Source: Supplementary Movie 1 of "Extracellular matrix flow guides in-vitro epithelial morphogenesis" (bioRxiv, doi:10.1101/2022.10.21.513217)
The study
The authors add Matrigel, a laminin-rich extracellular matrix preparation, diluted in growth medium on top of confluent monolayers of human pluripotent stem cells, and film the matrix and the epithelium to ask how the two relate.

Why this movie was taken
It follows one matrix component, laminin, live. The cells are a human pluripotent stem cell line (WTC) with one allele of the tight-junction protein ZO1 tagged with mEGFP (green). The medium contains 10% Matrigel, whose laminin was labelled before addition with an anti-laminin antibody and a far-red Alexa Fluor 647 secondary antibody (magenta). Confocal imaging began about 5 min after the mixture was added, with one stack every 15 min for about 24 h. There is one panel: a 3-D reconstruction of the monolayer seen obliquely, on a white background, with a clock in hh:mm running from 00:00 to 23:45. The scale bar is unlabelled in the movie; it is probably 100 µm, as in the matching supplementary figure. No Matrigel-free control is shown.

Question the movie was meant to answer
How is the added laminin distributed over the cell layer, does this change over 24 h, and how does it compare with the ZO1 signal?

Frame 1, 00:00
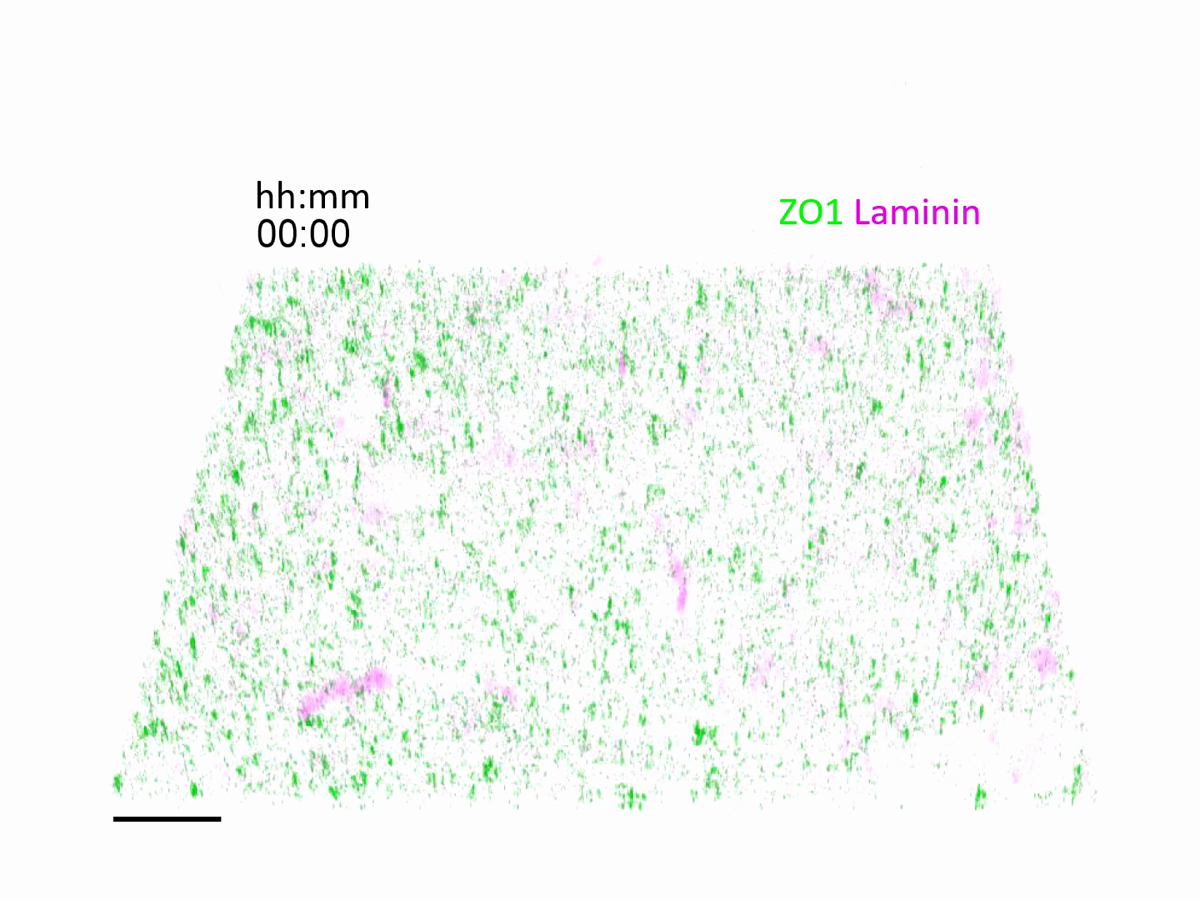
Human pluripotent stem cells in a confluent sheet form a polarised epithelium: ZO1, a scaffold protein of tight junctions, marks the belt where neighbours seal together near the apical surface, while integrins and other matrix receptors normally hold laminin at the basal side. Here laminin arrives from the wrong side, in Matrigel diluted over the apical surface. In other systems laminin trimers self-assemble into networks, helped by calcium and by receptors that concentrate them on cell surfaces. The experiment asks whether the added laminin stays dispersed, settles evenly, or gathers in a pattern related to the epithelium and its junctions.

About five minutes after addition, little laminin has accumulated on the layer. It appears as a few elongated aggregates, the largest roughly a scale bar long, among faint patches; these are probably preformed clumps or early deposits, and soluble laminin may be too dilute to show. ZO1 is spread across nearly the whole sheet as puncta and short streaks, with a few sparse areas, rather than resolved closed cell outlines. That could reflect discontinuous junctions, but weak signal and the thresholded oblique rendering could also fragment a continuous belt. Laminin shows no consistent relation to ZO1 yet.

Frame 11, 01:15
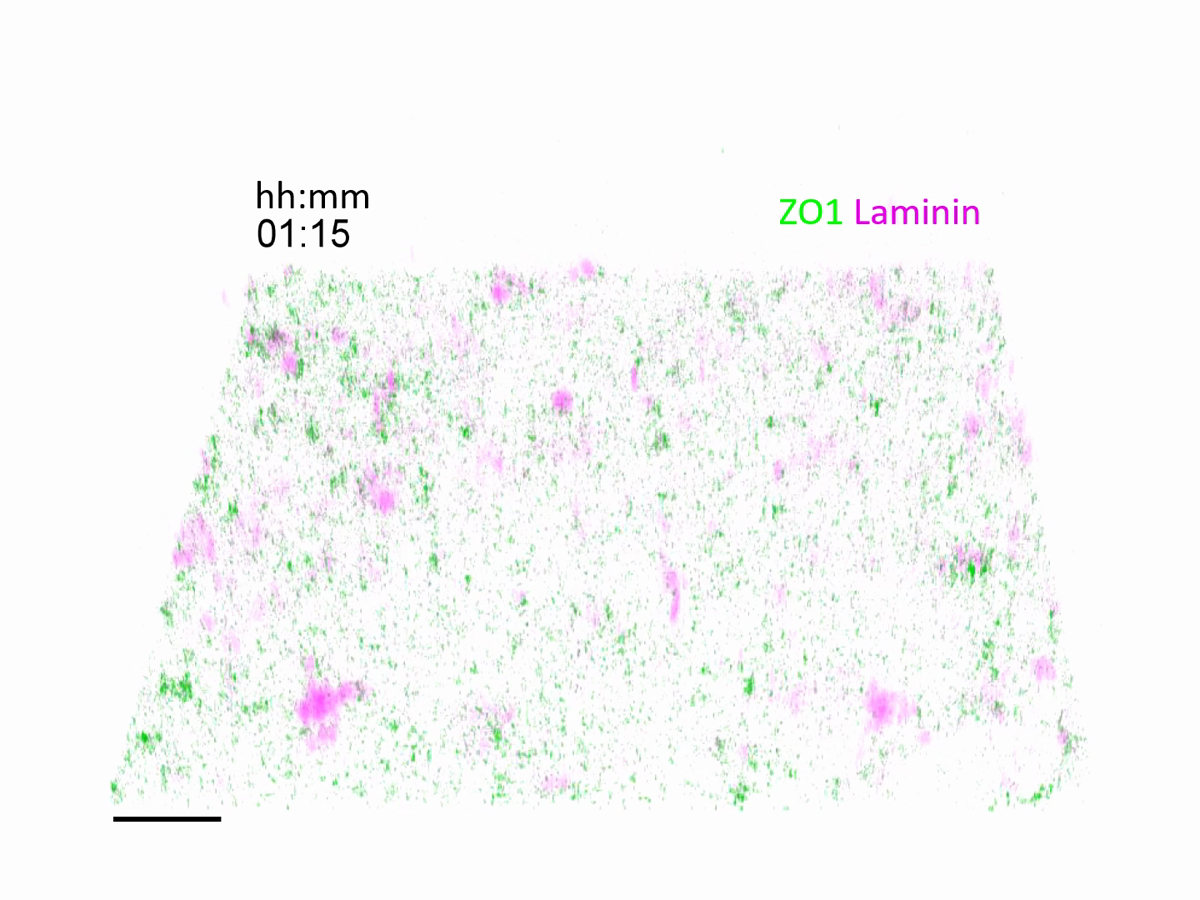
Laminin is now gathering on the epithelium in discrete places rather than as an even coat. Faint patches spread over the sheet in the first half hour; from about 00:45 several foci brighten and become compact, mostly staying in place, and a new cluster grows in the near right part of the sheet. Local growth at fixed sites suggests capture and self-assembly of laminin from the medium, though settling clumps could contribute. The largest elongated aggregate keeps its shape until about 00:45, then shortens into a dense, branched mass by 01:15. Cells may be pulling it together through matrix receptors, but passive folding or added material would look similar; the slender central aggregate barely changes.

ZO1 signal on laminin-free epithelium falls by about a third, which bleaching, focus drift or rendering could explain, so it is not evidence of junction loss. Part of the far-left region escapes this: ZO1 there rises slightly while laminin is still faint, so it grows from a little above to about twice the rest of the sheet. Local crowding or apical constriction could begin this, but tissue height could too. Elsewhere foci show no consistent relation to ZO1; one forms within an initially ZO1-sparse gap, others amid puncta.

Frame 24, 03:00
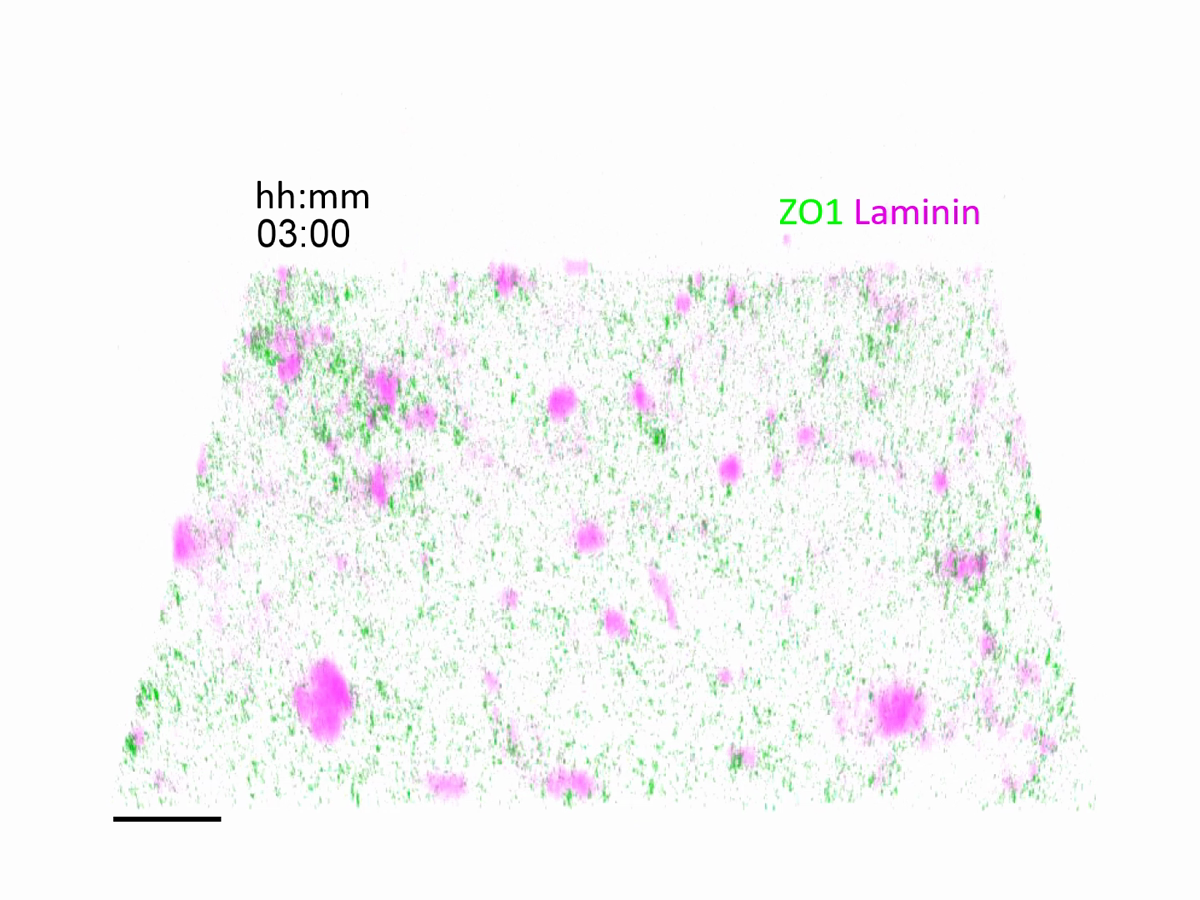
Laminin continues to concentrate into separate deposits, now by two routes. Existing foci enlarge in place, while new ones emerge faintly in previously almost bare central areas from about 02:00 and brighten over successive stacks. Gradual growth favours local capture and self-assembly over the arrival of large clumps, although small settling particles or cross-linking by the labelling antibodies could contribute.

Laminin deposits also compact. The large branched mass loses its arms by about 02:00, then broadens into an oval roughly half a scale bar wide, probably spanning several cells; a diffuse patch at the left edge condenses, and a thin far strand shortens into a spot. Receptor-mediated pulling by cells could do this, as could passive cohesion of the matrix. The slender central strand only tilts, so compaction is not uniform.

ZO1 puncta become denser around several laminin foci in the far left area, but isolated central foci have no such enrichment. The association is therefore local, and tissue height or focus could explain it.

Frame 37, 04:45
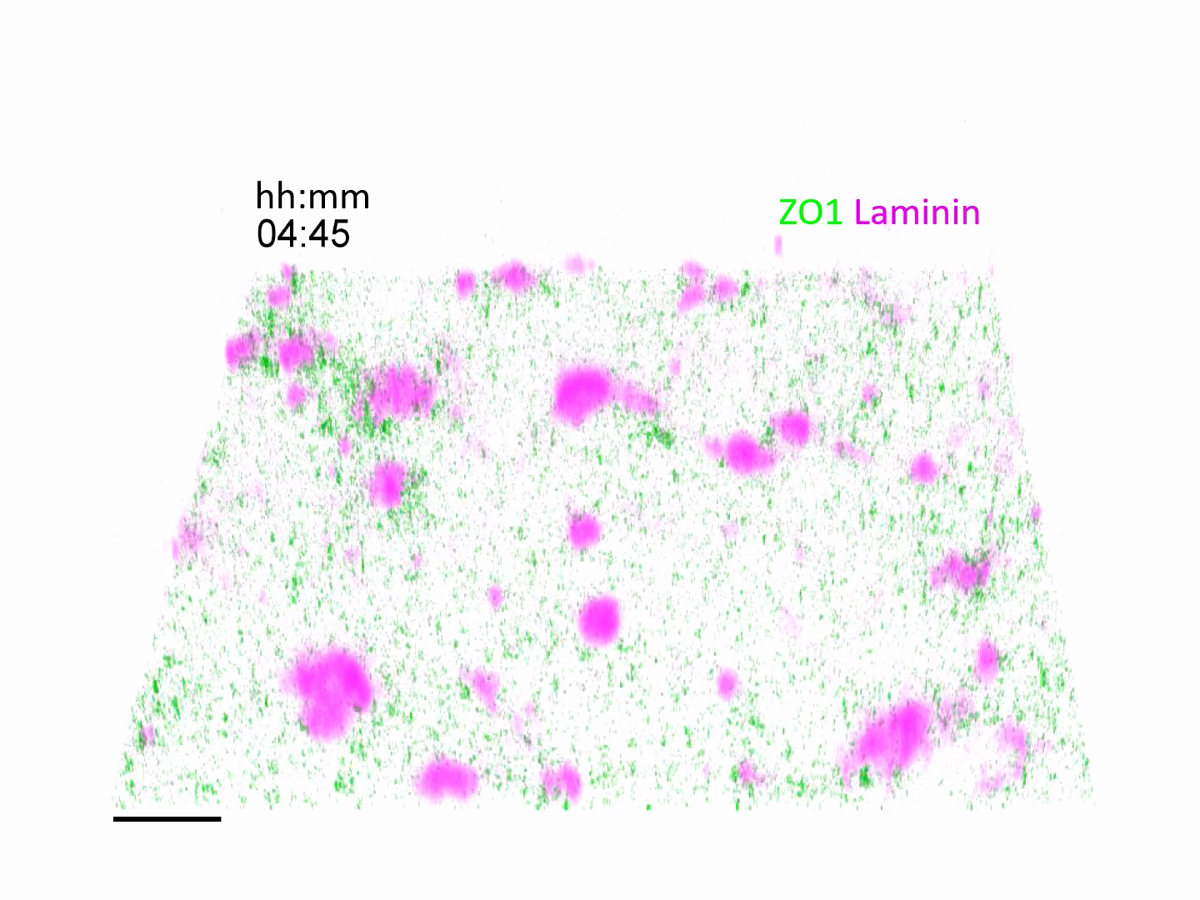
Laminin deposits now also grow by coalescing. The slender central strand, which earlier only tilted, is drawn into the neighbouring focus between 03:00 and 03:45, over less than half a scale bar; the joined mass then rounds into one dense deposit by 04:45. In the far left, two foci merge by about 04:15, and the enlarging far central deposit comes to touch an adjacent strand. Cells could be hauling connected matrix inward through integrins or dystroglycan, or carrying it as they move. Cohesion within the laminin network, perhaps aided by antibody cross-linking, could also draw deposits together and round them.

Other foci brighten without an obvious partner, so local capture from the medium probably continues. The left-edge deposit fades instead, perhaps by leaving the imaged volume.

ZO1 remains scattered and is still denser around some far-left deposits, but the newly rounded central deposit gains no ZO1 halo. Laminin consolidation therefore does not require a visible local rise in ZO1.

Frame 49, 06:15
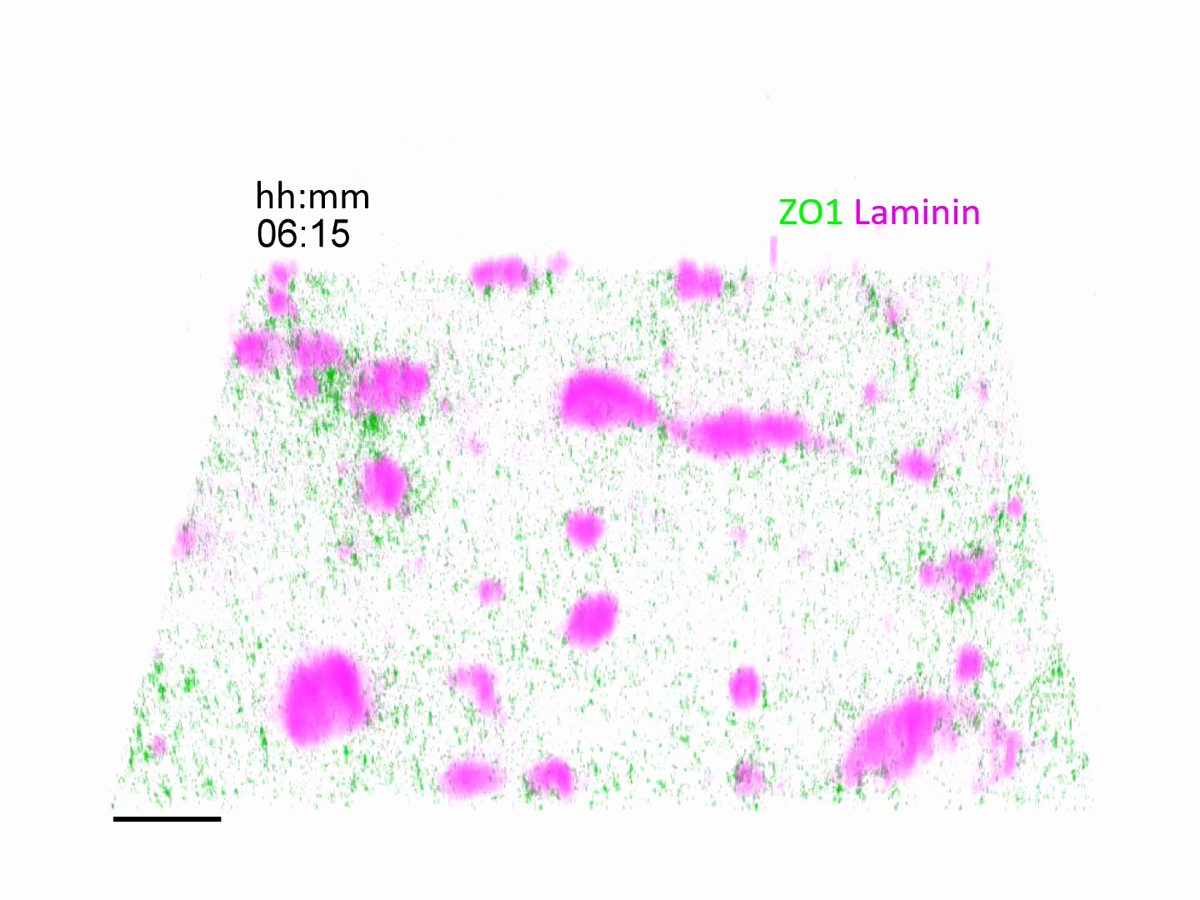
Laminin deposits keep coalescing, but now some join into elongated structures instead of rounding up. The far central deposit absorbs its adjoining strand, becoming a tapered mass, while the two foci beside it draw together and fuse into a band by 06:15. The mass and band point toward each other with only a thin bridge between them, as if the matrix were under tension along that line; traction from cells or incomplete relaxation of a cohesive gel could both explain this. The lobed left deposit fills its notch and smooths into an oval, consistent with compaction. The central deposit that had rounded by 04:45 becomes a tilted oval, however, so cohesion alone is a weaker explanation there; cell movement or pulling probably contributes.

ZO1 gathers into a compact patch between two far-left laminin deposits from about 05:15 and persists. Neighbouring junctions may be crowding or constricting there, although a local rise of the tissue would look similar. The central deposits still lack a clear ZO1 halo.

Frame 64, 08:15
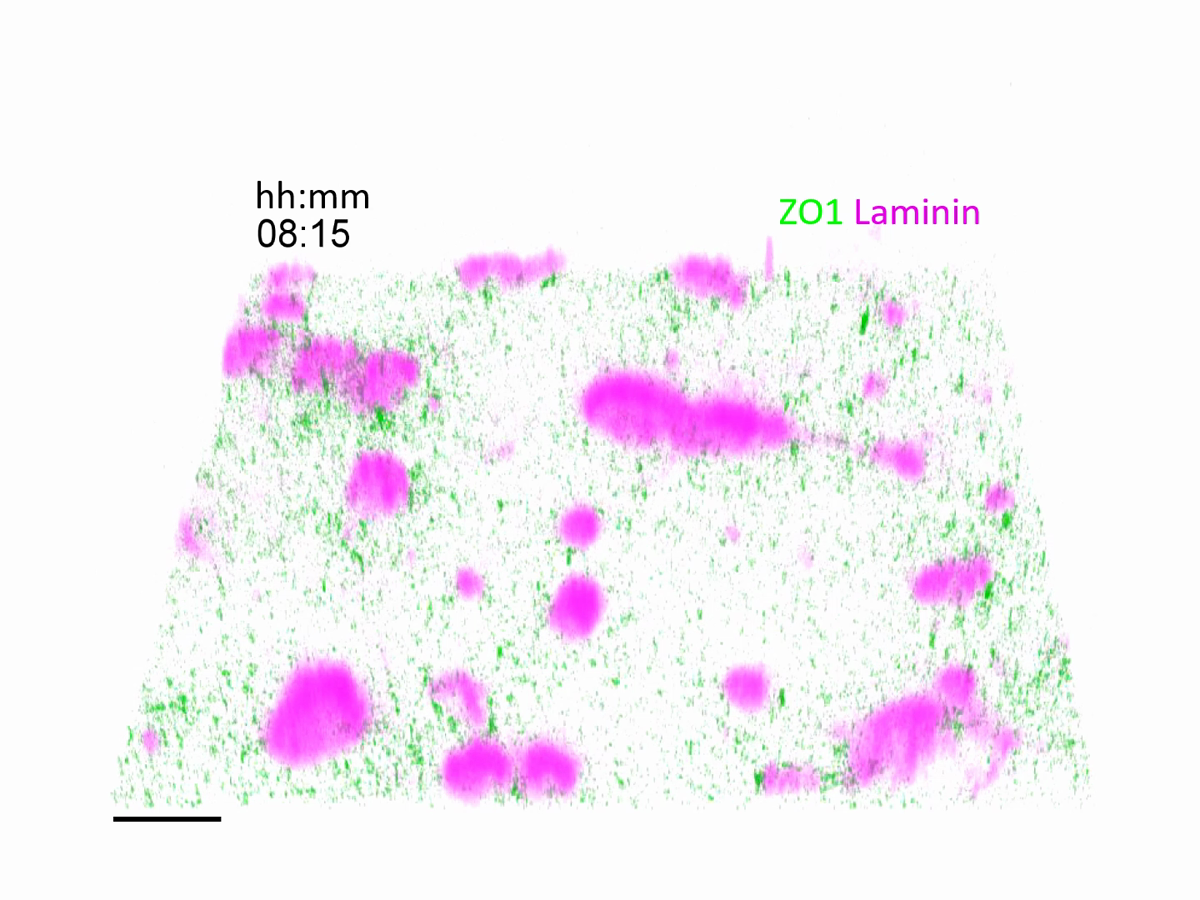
The tension-like link between the two elongated central laminin deposits now resolves into fusion. They approach from opposite directions: the outer end of the tapered mass moves inward by about a quarter of a scale bar and that of the band by somewhat less, so drift or uniform sheet flow cannot explain their meeting. The bridge shortens and thickens, contact is broad by about 07:15, and by 08:15 the laminin forms one long mass. A thin strand now links it to a smaller focus, which stretches toward it. Cells pulling on a connected matrix through integrins would fit, but so would contraction of the cohesive laminin network itself.

Elsewhere, the two near-edge laminin foci enlarge until they almost touch, the beaded right deposit condenses into a smoother band, and a focus joins the large near-right mass, so growth and consolidation continue together.

In the far left, laminin closes over some of the ZO1-rich ground, but a compact ZO1 patch persists just beyond the deposits, and the bare epithelium around it stays nearly four times richer in ZO1 than the rest of the sheet. The junction crowding suggested earlier is therefore partly hidden but lasting. ZO1 also begins to rise between the large left deposit and the near-edge foci. The fused central mass still has no ZO1 halo.

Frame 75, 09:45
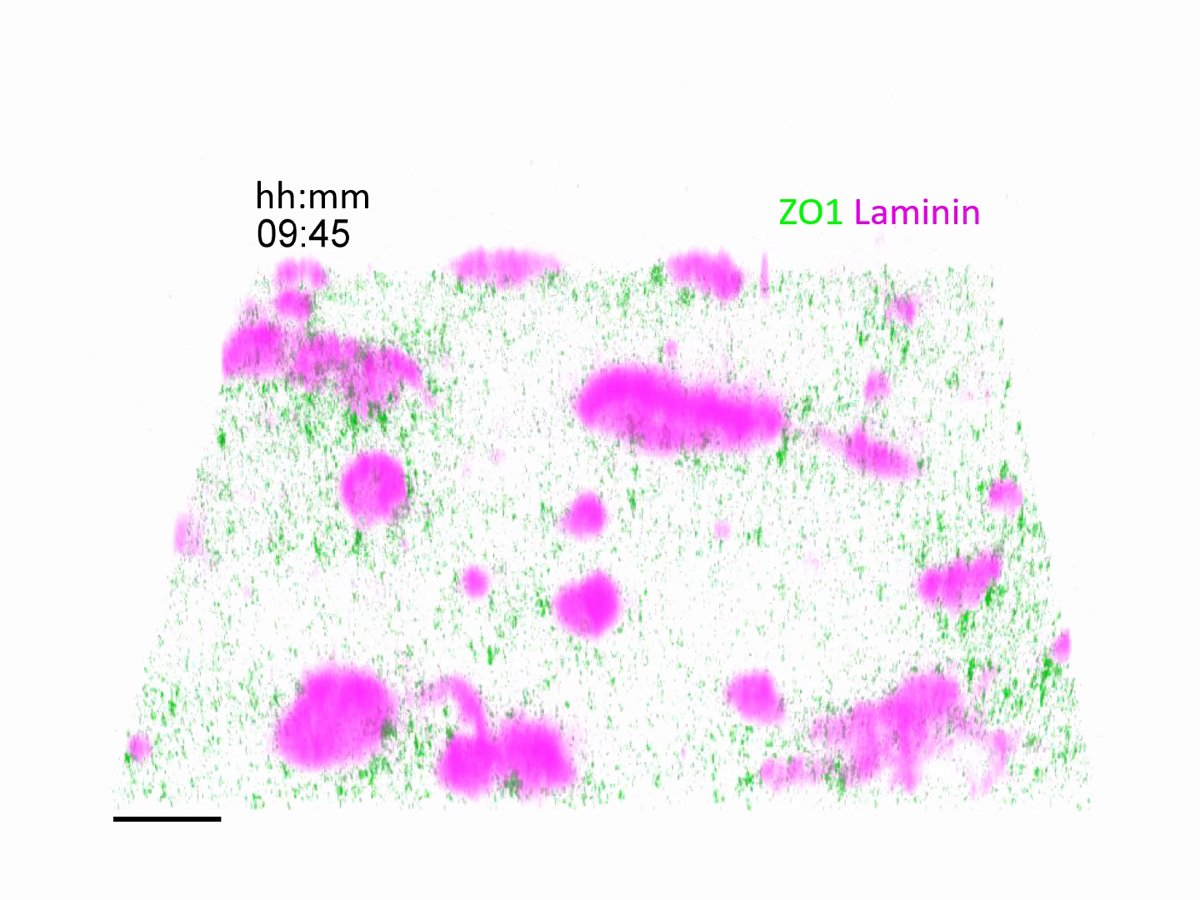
Laminin deposits keep joining, but one now opens out, so the matrix does not simply round up. The two near-edge foci press together into a broad, two-lobed mass, and the curved strand behind them thickens and connects to it, arching toward the large left deposit, which widens on that side. The fused central mass loses its waist yet stays elongated, as a cohesive gel would if relaxing slowly or held under tension. The neighbouring focus draws out into a spindle pointing at this mass and shifts toward it, while their link stays faint; pulling through the matrix is likely, by cells or by network contraction.

The large near-right mass instead becomes fainter and branched as it absorbs its adjoining focus and reaches the patch beside it. Cells may be spreading or stretching it unevenly, though tilting in depth could contribute.

ZO1 stays dense beside the far-left laminin, now nearly a continuous band. It also becomes about 2.5 times denser than elsewhere on the bare ground between the large left deposit and the two-lobed mass, and similarly dense between the near-right mass and the right edge, where almost no laminin has arrived. Junctions there may be crowding or constricting before matrix reaches them, though tissue height could also raise the signal. The central mass still has no halo.

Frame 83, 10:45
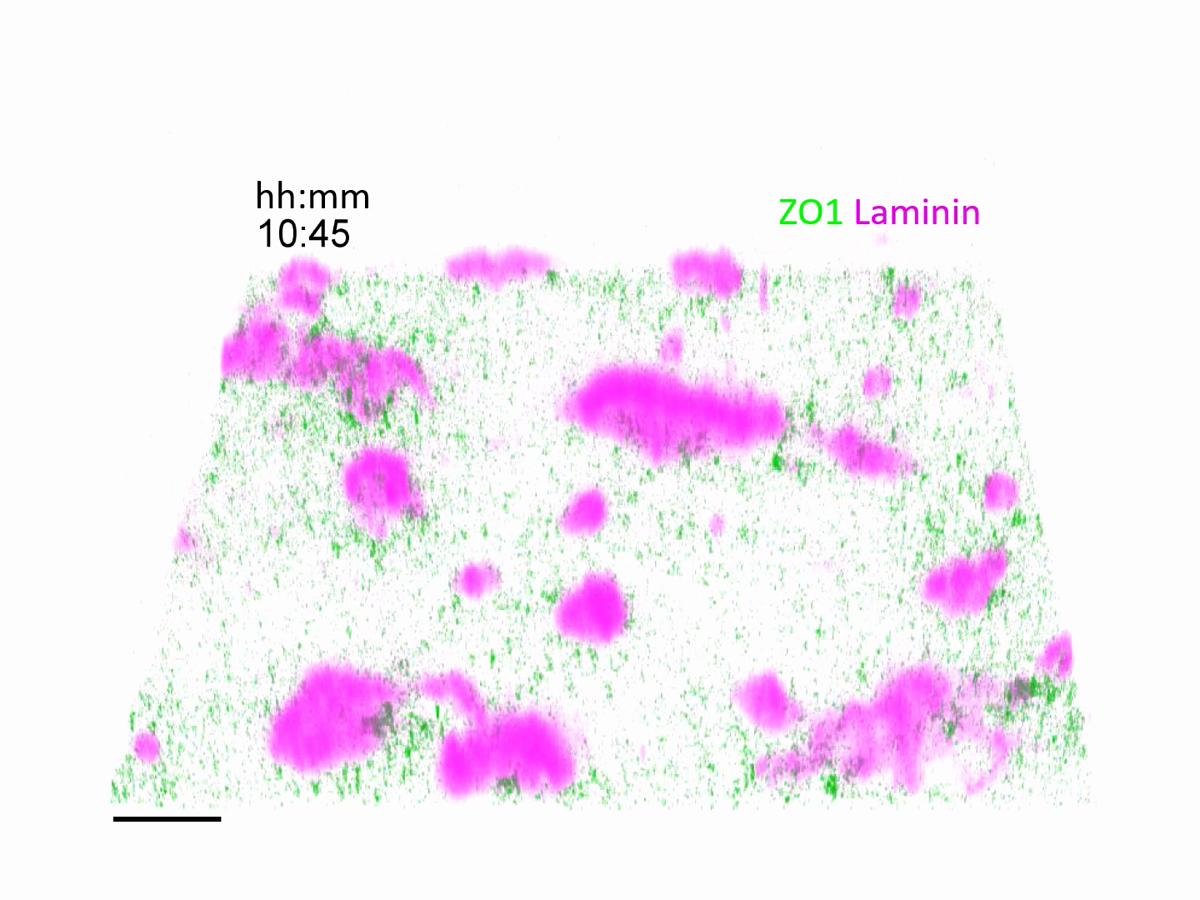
Epithelial junctions now appear to reorganise locally where laminin deposits approach one another. The ZO1-rich ground between the branched near-right laminin mass and the right edge contracts from scattered streaks at 09:45 into a compact patch by 10:30; laminin reaches it only then and overlaps it by 10:45. ZO1 enrichment therefore precedes laminin at this site. Beside the large left deposit, the ZO1 already present in the gap condenses into a second dense patch facing the strand of the two-lobed mass, and a smaller cluster sits between the central mass and its spindle-shaped neighbour. The far-left patch had a similar position, so apical constriction or crowding of cells between deposits is plausible, perhaps as they pull on shared matrix. Tissue folding would also concentrate ZO1, and the oblique projection cannot prove contact.

Laminin consolidation continues: the two-lobed mass fills its notch as the strand shortens, and two far-left foci fuse. The round left deposit and the central mass instead grow ragged, ZO1-flecked lower margins, suggesting uneven pulling or growth rather than simple rounding.

